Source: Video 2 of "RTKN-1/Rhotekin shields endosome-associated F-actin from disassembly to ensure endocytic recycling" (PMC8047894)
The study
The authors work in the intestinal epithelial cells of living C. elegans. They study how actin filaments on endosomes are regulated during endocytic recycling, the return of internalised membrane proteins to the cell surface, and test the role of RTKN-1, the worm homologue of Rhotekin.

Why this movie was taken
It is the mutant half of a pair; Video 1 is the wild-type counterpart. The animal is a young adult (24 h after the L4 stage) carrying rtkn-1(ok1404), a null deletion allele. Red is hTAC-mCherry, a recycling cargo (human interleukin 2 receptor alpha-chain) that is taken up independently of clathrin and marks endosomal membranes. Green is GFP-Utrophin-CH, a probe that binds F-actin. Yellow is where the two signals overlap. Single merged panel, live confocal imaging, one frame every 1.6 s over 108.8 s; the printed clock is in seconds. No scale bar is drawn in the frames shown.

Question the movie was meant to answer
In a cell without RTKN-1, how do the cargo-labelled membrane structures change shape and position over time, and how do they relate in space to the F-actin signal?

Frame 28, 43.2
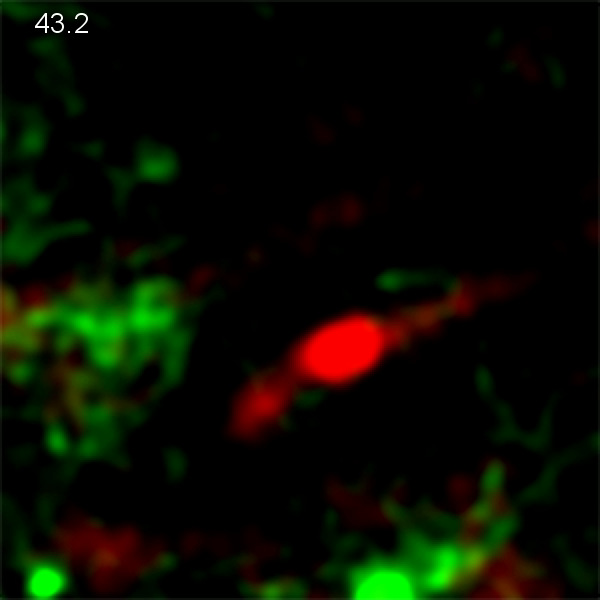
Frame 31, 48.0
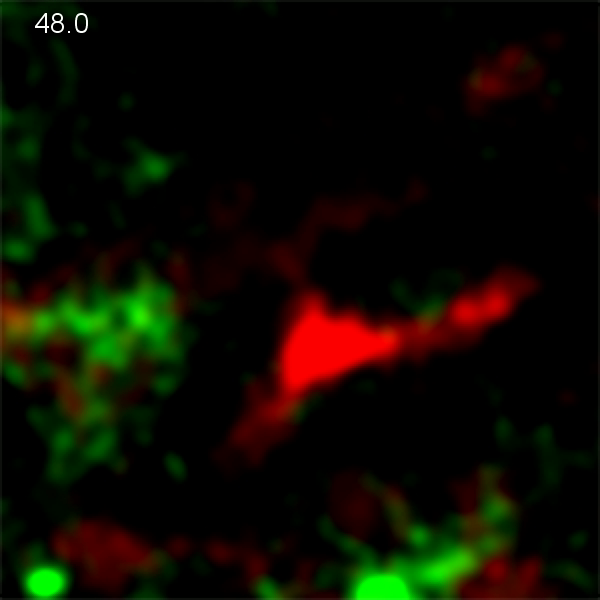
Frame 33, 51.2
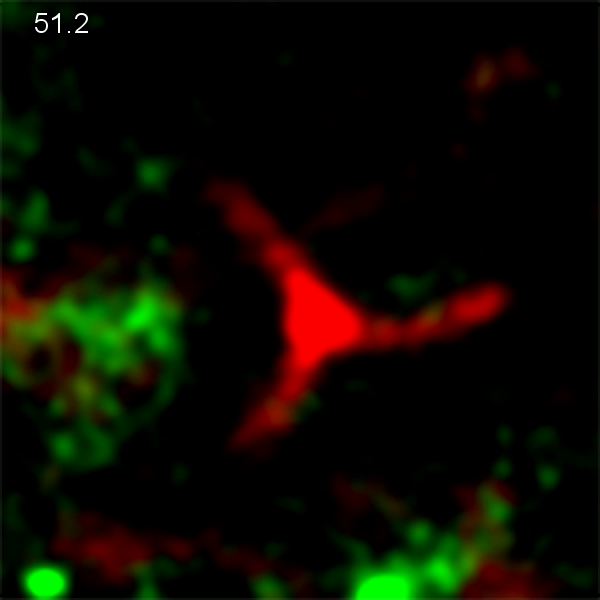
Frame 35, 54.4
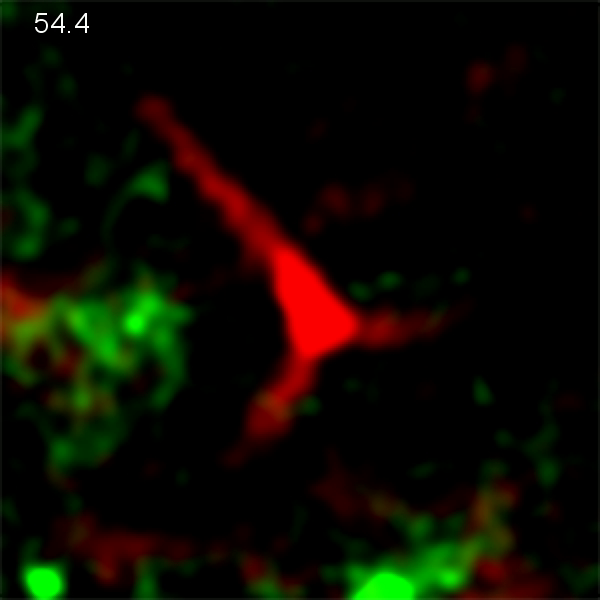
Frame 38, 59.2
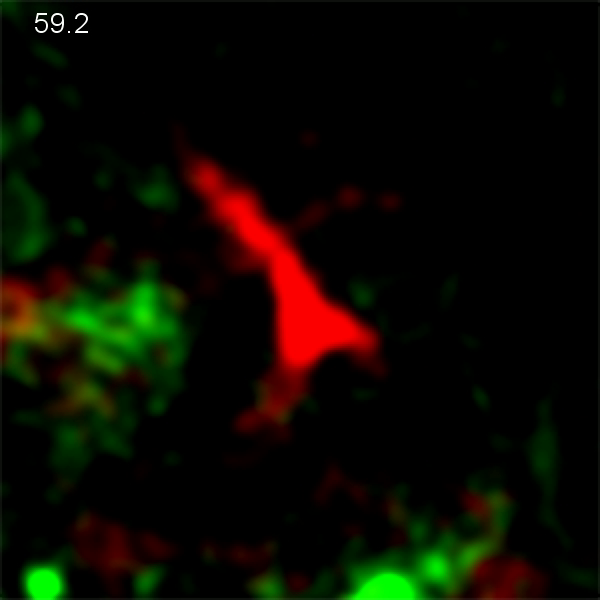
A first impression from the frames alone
An F-actin focus sits beside the membrane, then flanks the moving neck at nearly the same place for over 30 s. Seen: weak F-actin appears near, but apparently separate from, the body and third arm at about 32-37 s. F-actin is then found at nearly the same cell position through about 70 s while the arm swings, thins and refills against it, sometimes as two spots on either side of the neck. Inference: this looks less like actin recruited briefly to a scission site and more like a local actin site that the membrane meets and may be held by. That would suit an anchor or guide and explain why long actin contact does not cut. The notes treat this actin as a patch following the neck.

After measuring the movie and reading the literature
Faint actin spot stays put; membrane arm meets it
In one event in one worm gut cell lacking RTKN-1, a faint actin spot formed off the membrane and stayed nearly still while a membrane arm swung up against it, but nothing measured shows that the spot held or guided the arm.

This is one event in one rtkn-1 gut cell, and the test that matters most comes out even: while the arm touches the actin, a fixed point and a point moving with the neck explain it equally well (78% v 83% of frames 28-45). The tests that could show holding (removing the spot, bleaching it, further cells) cannot be run here.

What stands is the approach. Almost all the actin mesh seen in wild type is missing. A large hTAC endosome lies in a nearly actin-free area. A dim spot appears at about 27-32 s where there is no red signal, roughly 1 µm from the axis of the lower-left arm. Its x position hardly changes over frames 21-27, while the arm then swings about 38 pixels onto it. The spot is found in 17 of 18 frames from 21 to 38, with a spread below 0.1 µm. Over frames 21-45 a fixed point fits better at all four thresholds. Drift and bleed-through do not explain this.

On contact the picture changes. Actin on the lower arm rises from almost nothing to a clear signal, and the "two spots either side" are parts of a weak band crossing the neck. The fixed spot fades at frames 39-42, though partly above lower thresholds, and later the neck frame fits slightly better. A stationary piece plus actin on the membrane is the simplest reading, but recruitment and overlap cannot be told apart. Among 15 dim persistent specks the spot is second steadiest, not unique.

Holding or guiding has no positive support. In contact the neck sits at x = 270.2, sd 3.8; in the first eleven frames, with hardly any actin on the arm, it sits at 270.9, sd 3.1. The arm returned to an old position and was no steadier. The absence of a cut has ready explanations: mutant tubules mostly retract, and actin can remain at bud necks in mammalian cells.

In the passages and figures I opened the paper does not describe the spot; it says actin barely overlaps the tubules, and Fig. 5A brightness hides it. Organelles stopping at stationary actin patches are known in dendrites, and an actin-tubule bridge is known in this tissue. One wild-type carrier in Video 1 comes alongside pre-existing filaments. I read this as a local actin remnant met by a moving arm, in one event and one optical plane, with cause untested.

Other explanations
1. ACTIN RECRUITED TO THE NECK (scission patch or stabilising collar). For: arm actin rises from 0.02 to 4.45 on contact; left and cross-neck spots appear only then; late in contact the neck frame fits better. Against: the first spot is off the membrane before contact and does not follow the neck. About 0.25 as the main account; likely as an added part. Recruitment and mere overlap with existing actin cannot be separated.

2. ANCHOR OR GUIDE. For: near-stationary actin, long contact, no cut. Against: neck equally steady at the same place almost without actin; one event; no perturbation, bleaching or force test. About 0.1.

3. CHANCE MEETING with no interaction. For: steadiness within the speck range; near-membrane actin is not tied to the current outline more than to outlines 2-30 frames away (0.0355 at lag 0; 0.027-0.044 at others). Against: only 1 of 10 off-membrane persistent specks was met, too few to judge. Compatible with the best explanation, not excluded.

4. OUT-OF-FOCUS OR UNLABELLED MEMBRANE under the spot, so it was always endosomal. Not testable in one plane; about 0.15, overlapping rival 1.

5. NOISE, BLEED-THROUGH OR DISPLAY CLIPPING. The black background is clipped to zero and the gap at frames 39-42 does change with threshold. The spot itself starts where red is zero and lasts 17 of 18 frames: <0.05.

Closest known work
NEAREST: PMC6669925 (passages read): stationary F-actin patches in dendrites at which lysosomes stop, reverse or anchor, passively or through myosin Va. Same: stationary actin met by a moving organelle. Different: neurons, whole lysosomes, many events, position-randomised controls and perturbation. Left as new here: only that one off-membrane actin spot in an rtkn-1 worm gut cell was met by a recycling-endosome arm, without shown arrest.

PMC9274145 (passages read): branched actin confined to the endosome bud neck through fission; without coronins actin extends along the bud and buds stall. Same: long actin contact at a neck need not give a prompt cut. Different: endosome-owned actin; here the first spot was off the membrane.

PMC4894640 (passages read): EHBP-1 bridges actin and recycling tubules in this tissue; a possible tether, no fixed spot in what I read.

PMC7239482 (passages read): sid-3 mutant tubules suspend for long and retract without DYN-1 at them; same outcome, other explanation.

PMC8047894 (source): above. PMC3098849 (passages read) names anchoring of endosomes onto actin only as a possibility. PMC5891429 (opening seen in search only): RHO-driven actin in endosome positioning.

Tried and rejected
The first tight tracker failed because missing values entered its running position; its spot and control numbers were discarded and replaced by checks. Greedy linking joins the fixed spot to on-neck spots and makes it look mobile; not used for stationarity. The 84% v 60% whole-window result was split by epoch and found to come from before and around the approach, not from the contact period. A time-shift test for actin following the membrane outline gave no special agreement at lag zero. Pinning, tested by neck variance, was rejected as evidence. Body-centred coordinates fit worse in y over frames 21-45 (sd 18.3 v 4.0 px) but better in x (7.3 v 11.4 px).

